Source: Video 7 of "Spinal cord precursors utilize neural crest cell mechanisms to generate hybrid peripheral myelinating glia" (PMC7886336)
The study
The authors use live imaging, lineage tracing, mutants and drugs in zebrafish embryos and larvae to study how motor exit point (MEP) glia, a type of glia found along spinal motor nerve roots, develop.

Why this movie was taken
It is a time-lapse of an nkx2.2a:nls-egfp;foxd3:mcherry embryo, with no mutant or drug treatment stated. nkx2.2a:nls-egfp puts GFP in nuclei of the lateral floor plate (p3 domain) of the ventral spinal cord and cells derived from it, including perineurial glia. foxd3:mcherry labels neural crest cells, their derivatives such as dorsal root ganglia and Schwann cells, and MEP glia. In this single merged panel GFP appears green and mCherry magenta. Spinning disc confocal, 40x water objective; stated as one image every 15 min from 50 to 72 hours post-fertilization, played at 10 frames per second. The file seems to hold more distinct frames than this implies, so the interval is uncertain. No clock, labels or scale bar are visible in the frames supplied.

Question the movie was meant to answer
How do the position and number of labelled cells around the spinal cord boundary and motor exit points change over time, if at all?

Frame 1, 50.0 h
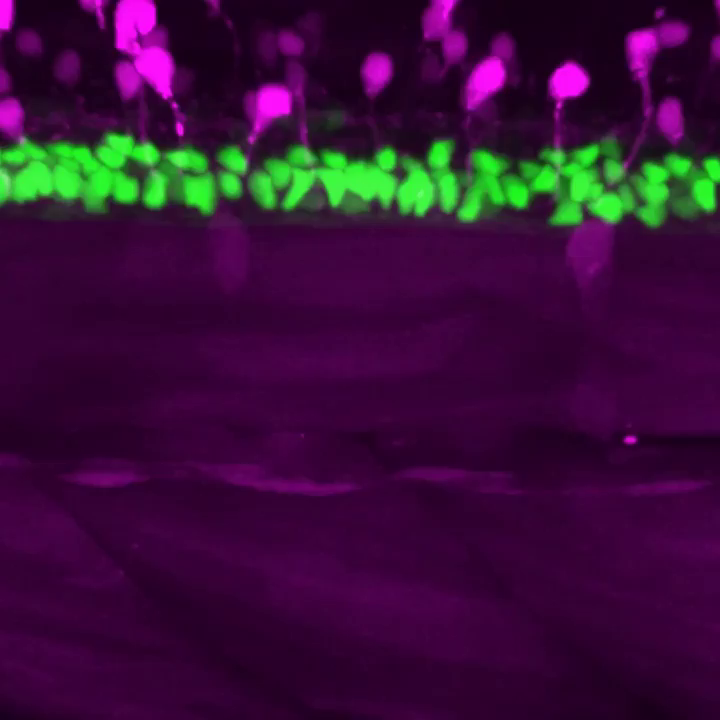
The ventral spinal cord meets the periphery at motor exit points, where motor axons leave the CNS and glia from two sources gather around the root. In the lateral floor plate (p3 domain), progenitors and their descendants carry nuclear GFP from nkx2.2a. From other work, perineurial glia arise here, migrate out through the exit points and ensheathe the nerve. The foxd3 reporter marks neural crest derivatives such as Schwann cells and dorsal root ganglia, as well as MEP glia, which settle just outside the cord and, in earlier studies, keep oligodendrocyte progenitors inside. The movie asks whether cells cross this boundary, and which lineage the glia settling at the root come from.

At 50 h the boundary looks intact: GFP nuclei form a crowded, continuous band several cells deep with a sharp ventral edge, and none clearly lies outside it. Just beneath, two dim foxd3-positive cells without visible GFP hang ventrally at sites spaced roughly like segmental roots. They are more likely crest-derived, perhaps future dorsal root ganglion cells, than MEP glia: in other work crest cells reach the roots before 48 h and form the ganglion, whereas cord-derived glia arrive between 48 and 72 h (PMC4181976). Dorsal to the band, bright rounded foxd3-positive cells extend thin processes ventrally, so most are probably spinal interneurons. Far ventrally, elongated foxd3-positive cells lie end to end, perhaps Schwann cells along a longitudinal nerve.

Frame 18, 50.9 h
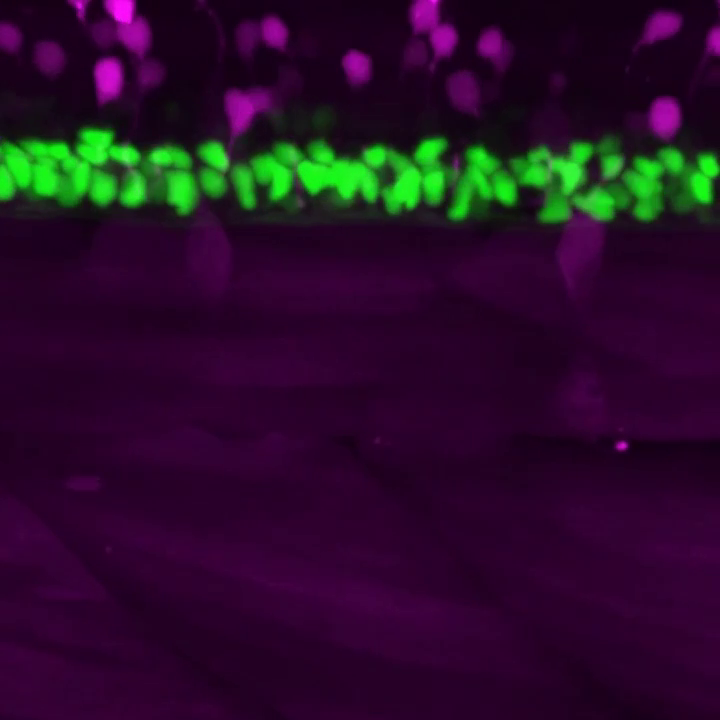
The CNS boundary holds through this first hour: the nkx2.2a-positive nuclei keep their order within the floor-plate band, and none crosses its ventral edge. Progenitors are therefore not yet leaving in any visible way, although perineurial glia that left earlier and lost their signal, or that lie outside the imaged depth, would be missed.

The two foxd3-positive cells beneath the band also stay at their sites. Each keeps a broad body against the cord and tapers ventrally, as expected for cells anchored beside a motor root. Staying put argues against passing migratory crest but does not make them MEP glia; with no GFP, settled crest cells such as ganglion precursors remain the simpler reading. A fainter foxd3-positive profile further along one root's path is perhaps a Schwann cell on the same nerve.

The longitudinal row dims sharply after the first image, together with the muscle background, and then keeps fading while several dorsal cell bodies shrink and dim, so imaged depth is probably shifting rather than cells dying. That would suit Schwann cells on the superficial posterior lateral line nerve, and cell counts there cannot be trusted.

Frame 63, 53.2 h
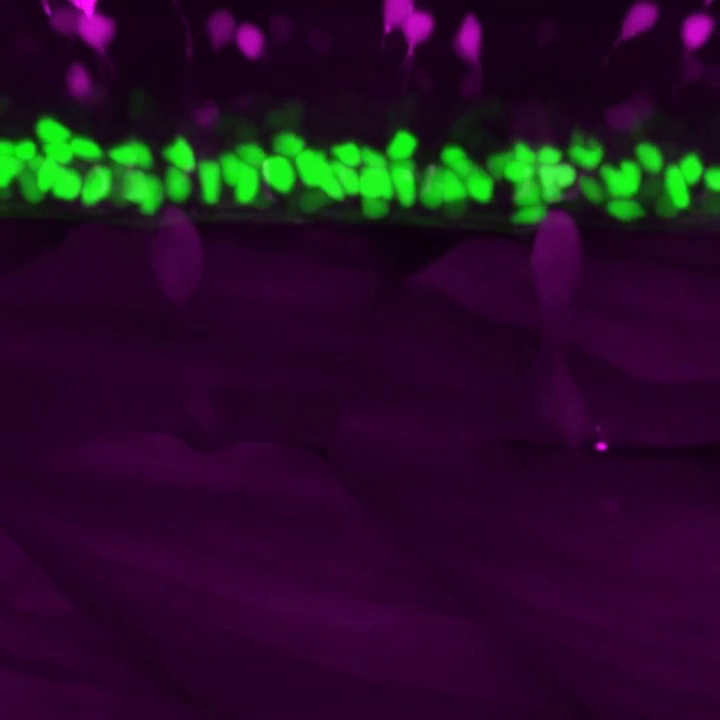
The foxd3-positive cells at both roots keep their posts just outside the cord while the nkx2.2a-positive progenitors remain inside, so no cell exchange across the exit points is visible yet. Each still abuts the floor plate's ventral edge and now has a full, oval body. At one root the cell narrows ventrally into a process that meets a second spindle-shaped cell, forming a chain, as crest-derived cells beside a nerve followed by a Schwann cell could do; an early MEP glial cell is possible but should carry GFP if it came from the floor plate. The other root has only a very faint distal profile.

The chain was already visible by 51.2 h, and superficial cells continue to fade as the focus drifts, so it was probably brought into view rather than newly assembled.

Within the floor plate, nuclei shift slightly among their neighbours. Beside one root, an nkx2.2a-positive nucleus bulges ventrally for most of the interval, then rounds up without leaving. It could be a cell probing the exit point, but crowding would look the same.

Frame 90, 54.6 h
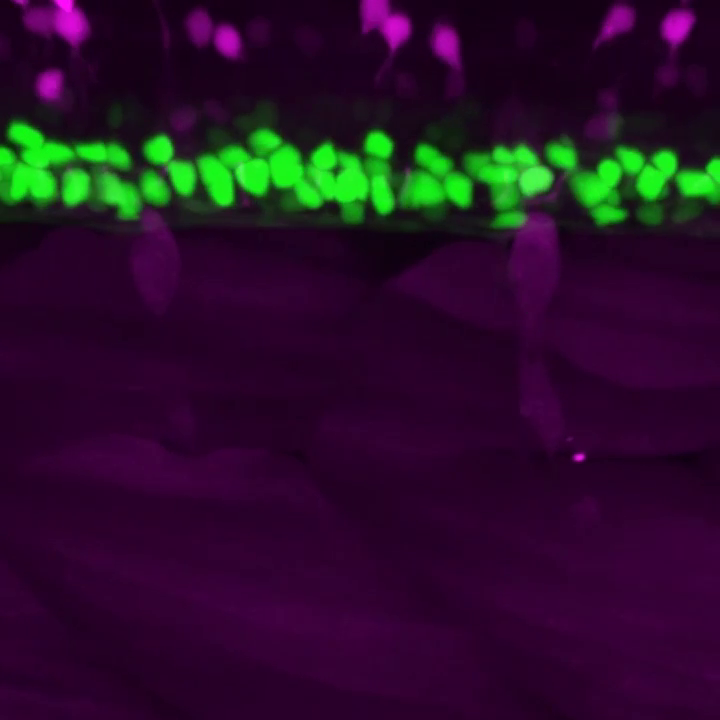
A foxd3-positive process stands out inside the floor plate, just above the root that carries the two-cell chain. It threads a gap between nkx2.2a-positive nuclei, and by 54.6 h it curves beneath a pale nucleus toward the exit point. At 50 h a dorsal foxd3-positive neuron sent its shaft down into this same gap before drifting out of focus, so the process probably belongs to that interneuron, though a foxd3-positive floor-plate cell or the cell outside reaching inward could look alike.

The pale nucleus is the most informative cell here: it elongates dorsoventrally around 54.1–54.3 h, then rounds up. Its paleness suggests GFP and foxd3 mCherry in one cell, which would make it a candidate floor-plate-derived glial precursor, but overlap of cells at different depths could look the same. Rounding might precede division, though no condensed chromatin or daughters are seen.

No nucleus has crossed the boundary. Both foxd3-positive cells at the roots stay outside, and the flattened nucleus beside the chain-bearing root remains at the ventral edge. The distal cell in the chain stands out better, perhaps through focus alone.

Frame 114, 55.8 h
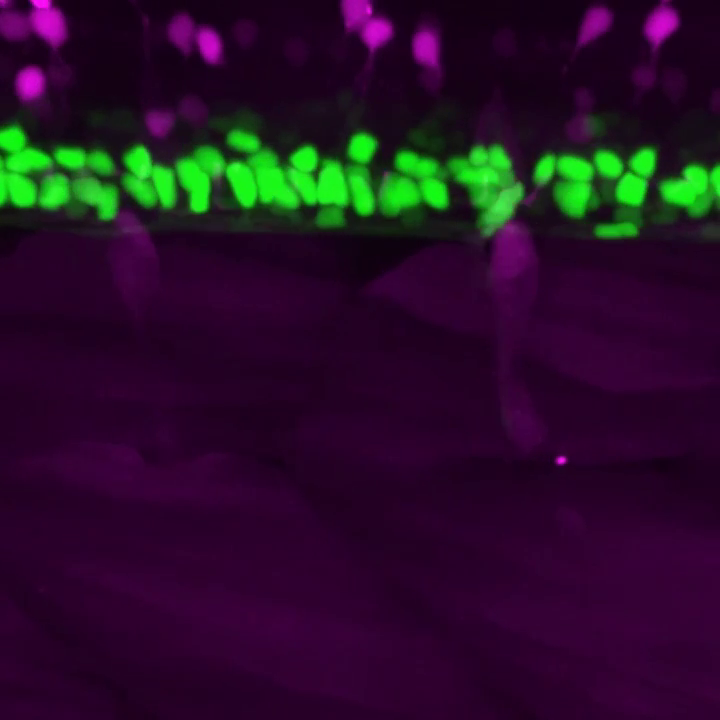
The pale nkx2.2a-positive nucleus makes its first decisive move toward a motor exit point. It stays compact above the chain-bearing root through 55.6 h, then by 55.8 h stretches obliquely to the cord's ventral edge, beside the top of the resident foxd3-positive cell. This abrupt deformation fits a nucleus being pulled through a tight gap toward the exit. The foxd3-positive process near its dorsal end keeps its place as the nucleus moves, so it is more likely a neighbour's process than this cell's trailing end. The flattened nucleus already at the cord's edge now overlaps the pale one, so the true leading tip is uncertain. The long rounded phase gave no visible daughters, which weakens the idea of imminent division.

A second nkx2.2a-positive nucleus, along the same process, also becomes slender, while another farther along the cord flattens and shifts along the ventral edge away from the root. Nuclei near the boundary are thus becoming mobile, but none is clearly outside. The resident foxd3-positive cell stays in place, its upper body brighter and rounder, perhaps as its nucleus shifts or focus changes.

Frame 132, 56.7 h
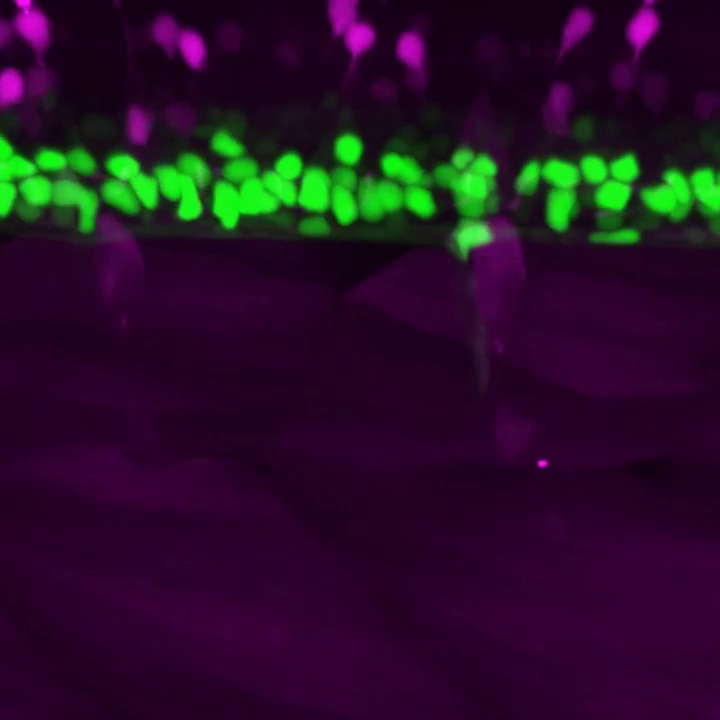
An nkx2.2a-positive cell now reaches out of the cord at the chain-bearing root, the clearest sign yet of a floor-plate-derived cell exiting. Between 55.8 and 56.0 h the oblique pale nucleus leaves its position and a bright nucleus lies flat at the exit point, so this is most likely the same cell. It stalls there until about 56.6 h, then its ventral end pokes just below the cord's edge by 56.7 h while the rest remains at the boundary. This fast-then-slow travel fits a stiff nucleus held up at a narrow opening. The foxd3-positive process inside the band stays where it was, so it was not this cell's tail.

From 56.0 h a faint GFP-positive process runs down the root beside the resident foxd3-positive cell, well ahead of the nucleus. It first reaches as far as the distal foxd3-positive cell, then draws back by about a fifth of its length by 56.5 h. Nuclear GFP has probably leaked into the cytoplasm, revealing a leading process that may have been there earlier.

The resident foxd3-positive cell broadens beside the newcomer, and its link to the distal cell fades, through retraction or focus drift. The other root shows no such exit.

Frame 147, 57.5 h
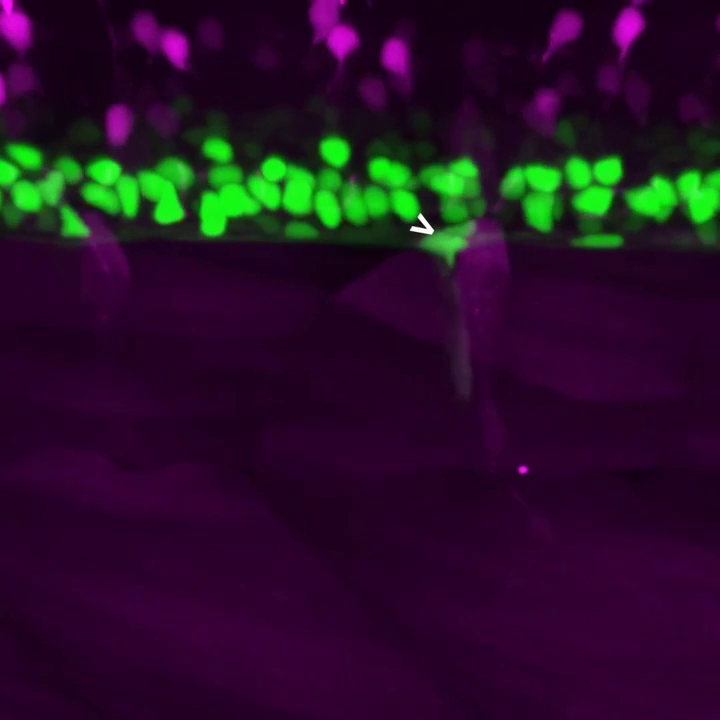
The nkx2.2a-positive cell at the chain-bearing root is still held at the exit point, and instead of advancing it spreads. Its compact signal, now marked by the authors' arrowhead, becomes a dimmer T or wedge by 57.2–57.5 h: one arm runs along the cord's ventral edge, another slants over the top of the resident foxd3-positive cell, and a short point still dips into the root. The cell may be bracing on the boundary while its nucleus is squeezed, with GFP spilling into its cytoplasm. Two overlapping nuclei, including the one flattened there earlier, would look similar.

The leading process gains no length but thickens distally, probably as cytoplasm flows in. Beyond it, the distal foxd3-positive cell becomes slender and reaches back toward the root, so the chain's faded link was probably not a lasting loss.

At the other root, an nkx2.2a-positive nucleus that had been bulging ventrally drops to the cord's edge beside the foxd3-positive cell there between 57.4 and 57.5 h, becoming wedge-shaped. A second exit may be starting, but it remains inside.

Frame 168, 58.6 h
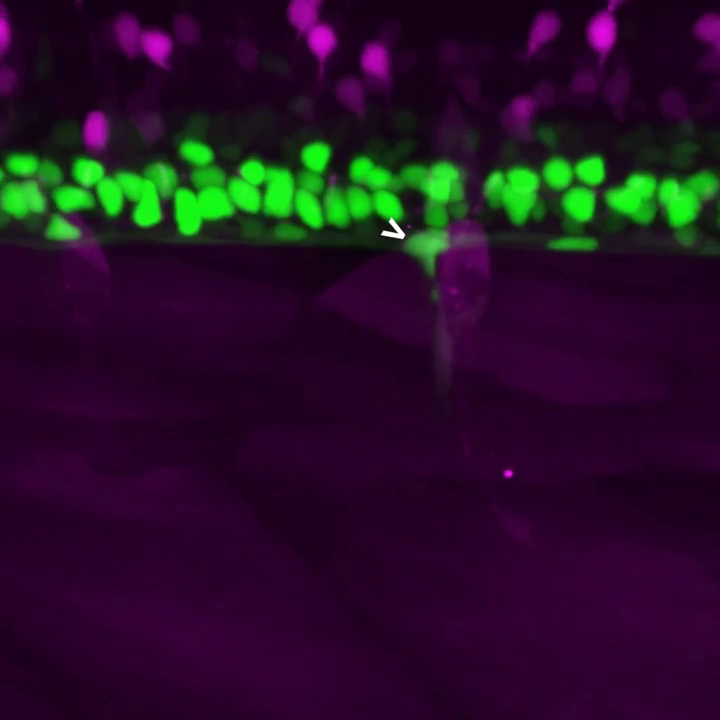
The nkx2.2a-positive cell stays lodged at the chain-bearing motor exit point and gathers into a funnel, its advance slow at best. The arm that slanted over the resident foxd3-positive cell is drawn in, and the ventral point now dips slightly deeper beside that cell. GFP beads appear in the neck below by about 57.9 h and one persists, joining the body to the leading process. Cytoplasm or a nuclear fragment may be squeezing through, or the process may be unevenly thick. The process tip stays roughly in place, with only a faint extension, so the bulk of the cell remains at the boundary.

The resident foxd3-positive cell becomes a better-defined oval with bright internal puncta, perhaps lysosomes holding mCherry or engulfed debris. The distal cell thins to a thread by 58.4 h, while signal farther along the nerve becomes more spindle-like, suggesting ventral movement, though focus drift could contribute.

At the other root, the wedge-shaped nucleus flattens around 57.9 h, then recovers without leaving, so that suspected exit has not progressed.

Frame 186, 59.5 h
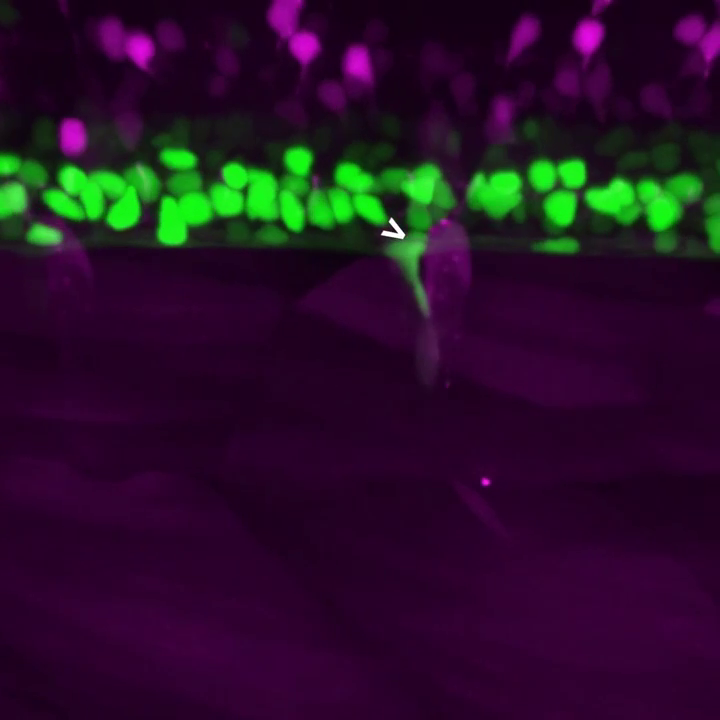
The nkx2.2a-positive cell moves further out of the cord, and the advance comes from the cell body feeding into the root rather than from growth of its leading tip. The beaded neck fills in over the first half of the interval and by 59.2–59.5 h is a smooth, bright stalk descending beside the resident foxd3-positive cell, while the broad top remains at the exit point. Nuclear material or GFP-filled cytoplasm is probably being drawn through the opening. This fits uneven filling of the neck better than a detached nuclear fragment.

Ahead of the stalk, the faint process draws up slightly and becomes a pale, oval swelling. Its paleness could mean GFP and foxd3 mCherry share one cell, as in a precursor turning on the glial reporter, but overlap with foxd3-positive membrane is equally possible.

The resident cell keeps its place as its internal puncta shift. The distal cell is now a slender spindle without a visible link upward. At the other root, the nucleus flattens and recovers repeatedly but stays inside.

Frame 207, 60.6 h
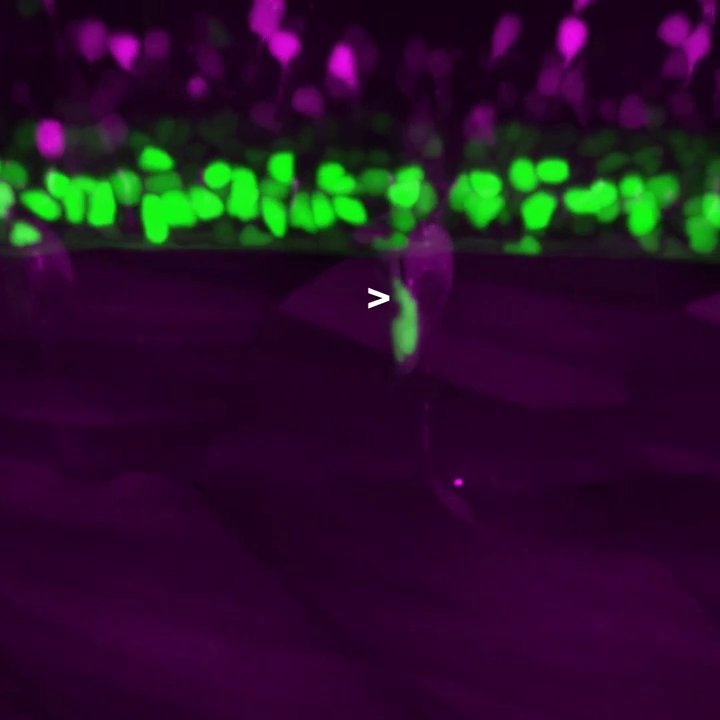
The nkx2.2a-positive cell has now left the spinal cord: its nucleus, held at the motor exit point for about four hours, clears the boundary in under an hour. The broad top drains into the stalk by 60.1–60.2 h, the rear separates from the cord's edge by 60.4 h, and by 60.6 h the GFP is a compact, elongated body alongside and just below the resident foxd3-positive cell. This looks like nucleokinesis: the pale swelling formed ahead, and the nucleus then squeezed into it, probably pulled or pushed by actomyosin. The funnel and stalk were therefore probably largely the deformed nucleus.

A faint foxd3-positive rim still caps its leading end, and thin strands trail back to the exit point, strengthening the case for one cell carrying both reporters, although overlap with the resident cell remains possible.

A small, flat nkx2.2a-positive nucleus remains at the exit point, perhaps the overlapping neighbour suspected earlier. The resident cell stays put, and the distal foxd3-positive cell again shows a thread toward the root. The other root shows no exit.

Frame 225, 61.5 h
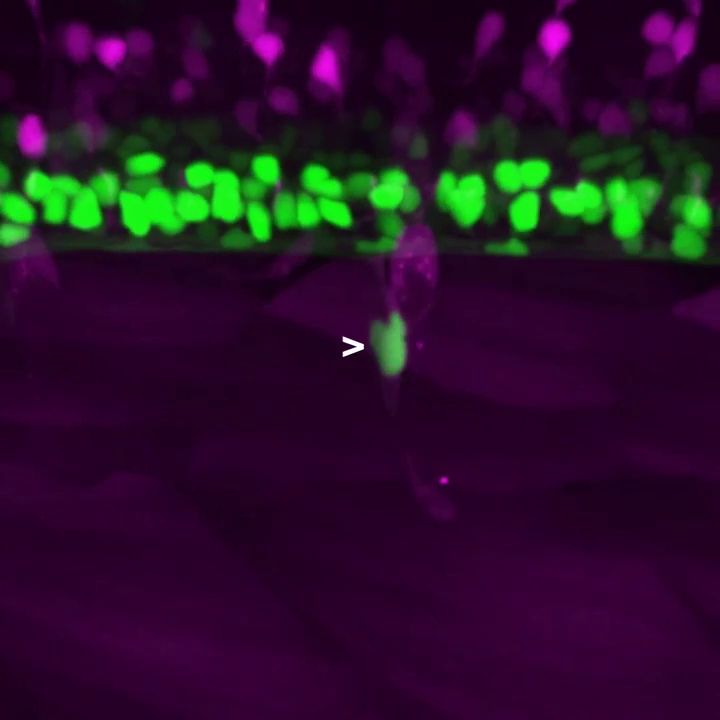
Having cleared the motor exit point, the nkx2.2a-positive cell pulls up its rear and rounds out on the root. Its tail of nuclear signal stays stretched toward the cord until about 61.2 h, then shortens as the body widens, while the front advances only slightly. A lobe bulges toward the resident foxd3-positive cell at 60.9 h and again at 61.2–61.4 h, and by 61.5 h the broad side faces the other way. This suggests a soft nucleus recovering from confinement while cytoskeletal forces still deform it; no daughters separate, so division is not supported.

By 61.5 h a tapered foxd3-positive process extends ventrally from this nucleus toward the distal cell, and a foxd3-positive strand trails back to the exit point. Signal at both poles strengthens the dual-reporter reading, though membrane of the resident cell could still contribute.

The resident cell remains against the cord, and its puncta become more conspicuous. A faint slanting foxd3-positive profile emerges beneath the cord nearby, perhaps through focus. The flat nucleus stays at the exit point, and no second cell leaves.

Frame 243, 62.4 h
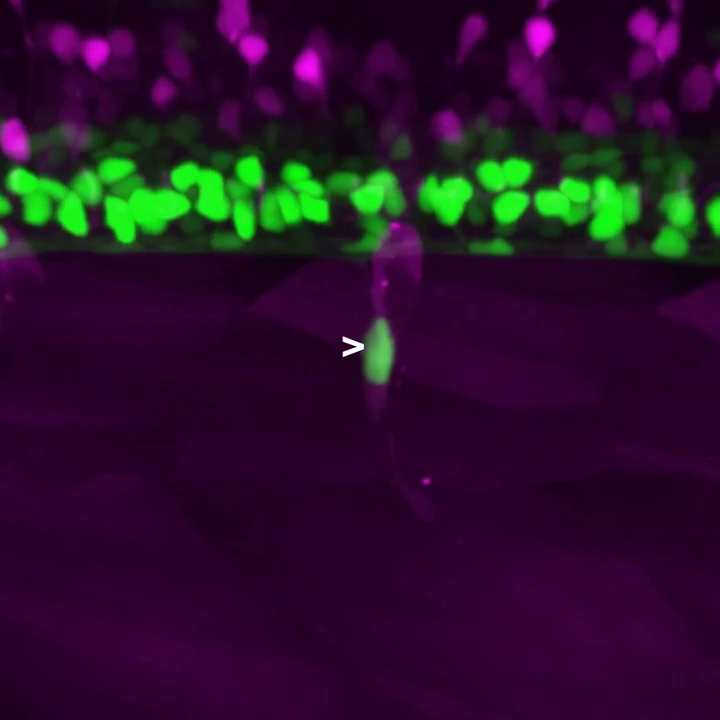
The nkx2.2a-positive cell pauses on the motor root and streamlines along it, rather than travelling further. Its nucleus loses the side lobe of 61.5 h, and from about 62.1 h it is a smooth spindle lying parallel to the nerve, with little ventral gain once tissue drift is allowed for. The nucleus is probably relaxing after its squeeze while the cell aligns with motor axons or neighbouring glia. No daughters appear.

A foxd3-positive cap broadens beneath the nucleus into a tapered cone, while another foxd3-positive strand joins its dorsal end to the exit point. Persistent mCherry at both poles favours one cell carrying both reporters, though the resident foxd3-positive cell may supply the dorsal strand. A thread toward the distal cell shows better around 62.1–62.3 h, then fades, so contact is unsettled.

The resident cell remains against the cord with fewer, brighter puncta. The slanting foxd3-positive profile nearby shrinks to the cord's edge and disappears by 62.4 h, through retraction or focus change. The flat nucleus stays at the exit point. At the other root, the nucleus that had dropped to the cord's edge drifts out of view without having left.

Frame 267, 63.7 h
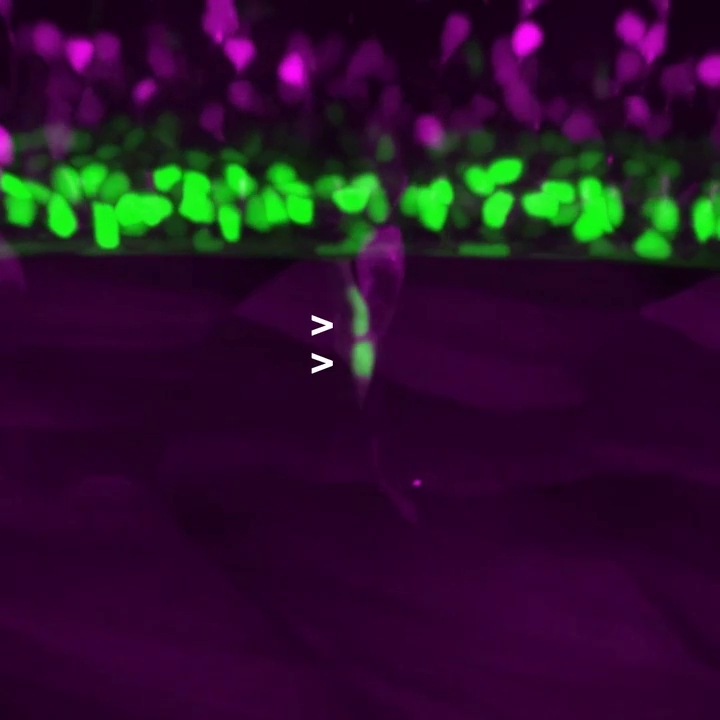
The nkx2.2a-positive cell that left the cord now divides on the motor root, so one emigrant becomes two. Its spindle-shaped nucleus shortens into an oval by 62.8 h. By 62.9 h the nuclear envelope is breaking down and GFP fills the cytoplasm, and from 63.1 h a dense band, probably the metaphase plate, lies across the nerve axis. The chromosomes separate along the nerve by 63.4 h, and from 63.5 h two daughter nuclei have re-formed in line, by 63.7 h the dorsal one slender and the ventral one oval. Their axis keeps both on the root, although completed abscission cannot be confirmed.

Mitosis also exposes the cell's outline. The released GFP shares a pale cytoplasm with foxd3 mCherry, from the ventral tip up a tail toward the exit point, so the cell very probably carries both reporters and owns its dorsal process, which it keeps through division. At 62.9 h a second, shorter arm also slants up past the lower flank of the resident foxd3-positive cell. This supports a floor-plate origin for foxd3-positive, MEP-like glia. The resident cell stays alongside, undivided and without nuclear GFP. The candidate nucleus at the other root is no longer in view.

